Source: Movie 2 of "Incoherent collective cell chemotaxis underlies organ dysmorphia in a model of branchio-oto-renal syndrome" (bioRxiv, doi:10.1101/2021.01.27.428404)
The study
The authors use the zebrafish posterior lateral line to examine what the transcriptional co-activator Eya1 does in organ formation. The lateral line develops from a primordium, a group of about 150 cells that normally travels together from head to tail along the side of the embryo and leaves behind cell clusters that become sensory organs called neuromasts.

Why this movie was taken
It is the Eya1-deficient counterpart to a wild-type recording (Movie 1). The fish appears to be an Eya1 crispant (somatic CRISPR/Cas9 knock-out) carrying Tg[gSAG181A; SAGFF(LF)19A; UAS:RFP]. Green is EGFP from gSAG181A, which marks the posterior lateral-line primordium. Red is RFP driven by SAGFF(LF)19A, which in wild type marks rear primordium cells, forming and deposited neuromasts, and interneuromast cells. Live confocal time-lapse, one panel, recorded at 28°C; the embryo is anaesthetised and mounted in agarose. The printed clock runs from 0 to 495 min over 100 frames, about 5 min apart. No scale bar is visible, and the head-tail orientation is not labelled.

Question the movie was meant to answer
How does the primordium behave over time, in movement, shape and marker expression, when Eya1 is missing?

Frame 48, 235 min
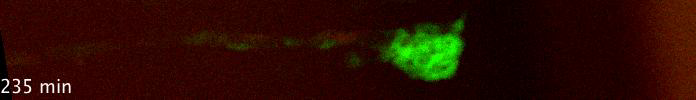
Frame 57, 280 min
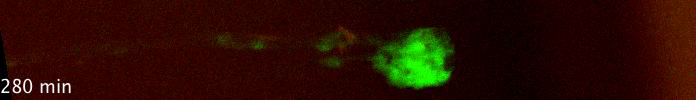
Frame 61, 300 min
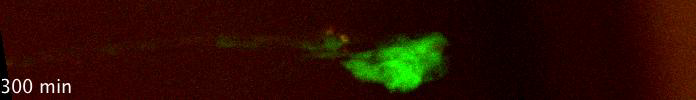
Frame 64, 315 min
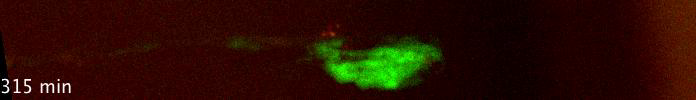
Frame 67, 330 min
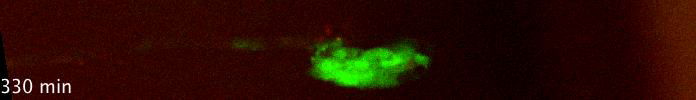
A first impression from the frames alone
The reversal may be a compact U-turn by internal rotation, not a polarity flip. Seen: from about 250 min the lower half moves rearward while the upper half holds or creeps forward. The lower leading corner is withdrawn, bright patches shift rearward along the lower side, and the new leading tip grows from the lower rear lobe. The group's centre had already been sinking toward the lower side during the stall. Established knowledge: primordia can U-turn by doubling over with their leaders still in front. Inference: in a body this short and round, a U-turn could appear as circulation (forward above, back below), with original leaders sliding along the lower side to become the new front. This challenges the summary's preference for a flip in which former rear cells lead. Cell identities are not resolved, so both remain open.

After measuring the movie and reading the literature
Stalled cell group shears round before heading back
In one Eya1-deficient fish the stalled primordium turns back towards the head while its lower side slides past its upper side for about three hours, and the tissue that first leads the return comes from the old rear and middle, with the original leaders about halfway back and possibly catching up later.

The deciding test is missing: no cells are labelled individually, so where the new leaders come from rests on texture flow in a flat view of one fish.

A wild-type lateral-line primordium moves steadily tailward. This Eya1-deficient one stalls, rounds up and returns towards the head. The authors name this a u-turn and plot it as a kymograph. The first reader proposed that the interior circulates so that the original leaders slide along the lower side and stay in front.

The circulation is seen. Over frames 48-66 the lower half moves rearward faster than the upper half, which holds or creeps forward only until about frame 58. Curl is 0.144 per frame (95% CI 0.115-0.173), with the same sign in 19 of 19 frame pairs. It is indistinguishable from zero during this fish's forward run and in wild type. The motion begins rotation-like and becomes mostly shear.

The proposed outcome is only partly supported. Of 38 tracks started in the lower leading part at frame 50, none is in the front fifth at frames 62, 68 or 72, against 8, 6 and 6 of 16 from the lower rear and 7, 4 and 6 of 84 from the middle. Stills show the new tip growing as a lobe of the lower rear and joining dim trail material. A synthetic half-turn would have been recognised. So the first tip is probably not the original leaders.

Several measurements pull the other way. Tracers lag behind the body. When this lag is removed, old lower leaders keep gaining: median position 0.38 at frame 70 and 0.23 at frame 86, where 0 is the tip, with 13 of 56 in the front fifth from one start frame but only 1 of 68 from another. Accumulated half-curl by frame 86 is about 165 degrees, mostly shear. One hand-placed patch came within about 20 px of the tip. Few tracks pass a reverse check. A delayed U-turn, completed after the retreat has begun, therefore remains possible.

The best reading is a partial tumble with shear, whose first leaders come from the lower rear and middle. Cause is untested; the loss of Cxcr7b is the authors' explanation. The nearest relatives are mosaic primordia that tumble until competent cells take the lead and U-turns at gaps in the Sdf1 trail with leaders kept in front. Crispants are usually mosaic (established knowledge), so tumbling is a plausible kin, not a demonstrated one. Photoconverting the front quarter at about 200 min, and scoring its position at 300, 360 and 430 min, would decide between them.

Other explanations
1. Compact U-turn with original leaders at the front, about 25%, chiefly in a delayed form. FOR: circulation has the right sense; half-curl sums to about 165 deg by frame 86; after lag correction lower leaders reach median 0.23 by frame 86, 13 of 56 in the front fifth; one patch came near the tip. AGAINST: 0 of 38 lower-lead patch tracks in the front fifth at frames 62, 68 or 72, though the group is already retreating.
2. Polarity flip with plain shear and no rotation, about 12%. FOR: shear dominates after frame 55. AGAINST: dv/dx is positive in frames 48-54 (0.053 [0.040,0.066]) and 55-61 (0.022 [0.009,0.036]). dv/dx is also slightly positive in the forward run (0.011), so the later, smaller values are weak evidence.
3. Roll about the long axis, or layers at different depths, seen in projection, about 5%. Not testable without z.
4. Drift, sample rotation or display artefact, about 3%. AGAINST: curl is confined to the turn; trail and red debris do not travel with the group; a left-behind fragment stays at x=393-404 over frames 76-96. A right-edge drift test gave -4 to +2 px at isolated frames and was too noisy to use.

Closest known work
PMC6107837 (review, opened in passages), nearest: mosaic primordia (wild-type cells in cxcr4b mutants; lef1 mutant cells near the front) stop and tumble until competent cells hold the lead, then migrate normally. Same: stop, tumble, new leaders. Different: chimeras, not Eya1, and no reversal to the head in those passages.
PMC1847803 (opened in passages): cites a U-turn at a gap in the Sdf1 trail in which the primordium doubles over and its leading region stays leading. Same: reversal to the head. Different: here Sdf1a is reported normal, the body is round, and the first tip is not the old front.
PMC11459259 (opened in passages): published source; u-turn only.
PMC5393887 (searched): no match for reversal words.
PMC3159980 was not in the collection. Haas and Gilmour 2006, McGraw 2011 and Valentin 2007 were not read.
Left as new: measured one-handed shear during an Eya1-deficient reversal, and evidence on where its first tip comes from, in one fish.

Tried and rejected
First velocimetry under-read fast motion because of its +/-7 px search; replaced. Dense optical flow fell behind the body; set aside, though it also put 0% of lead-quarter tracers in the new front quarter. Checks returned nothing. In forward and wild-type controls the patch tracker keeps order but slips rearward, and few tracks pass the reverse check. My earlier statement that no lower-lead track reached the front fifth had not been counted; it now has been. Whether the fragment left at x=393-404 is old leaders could not be tested.

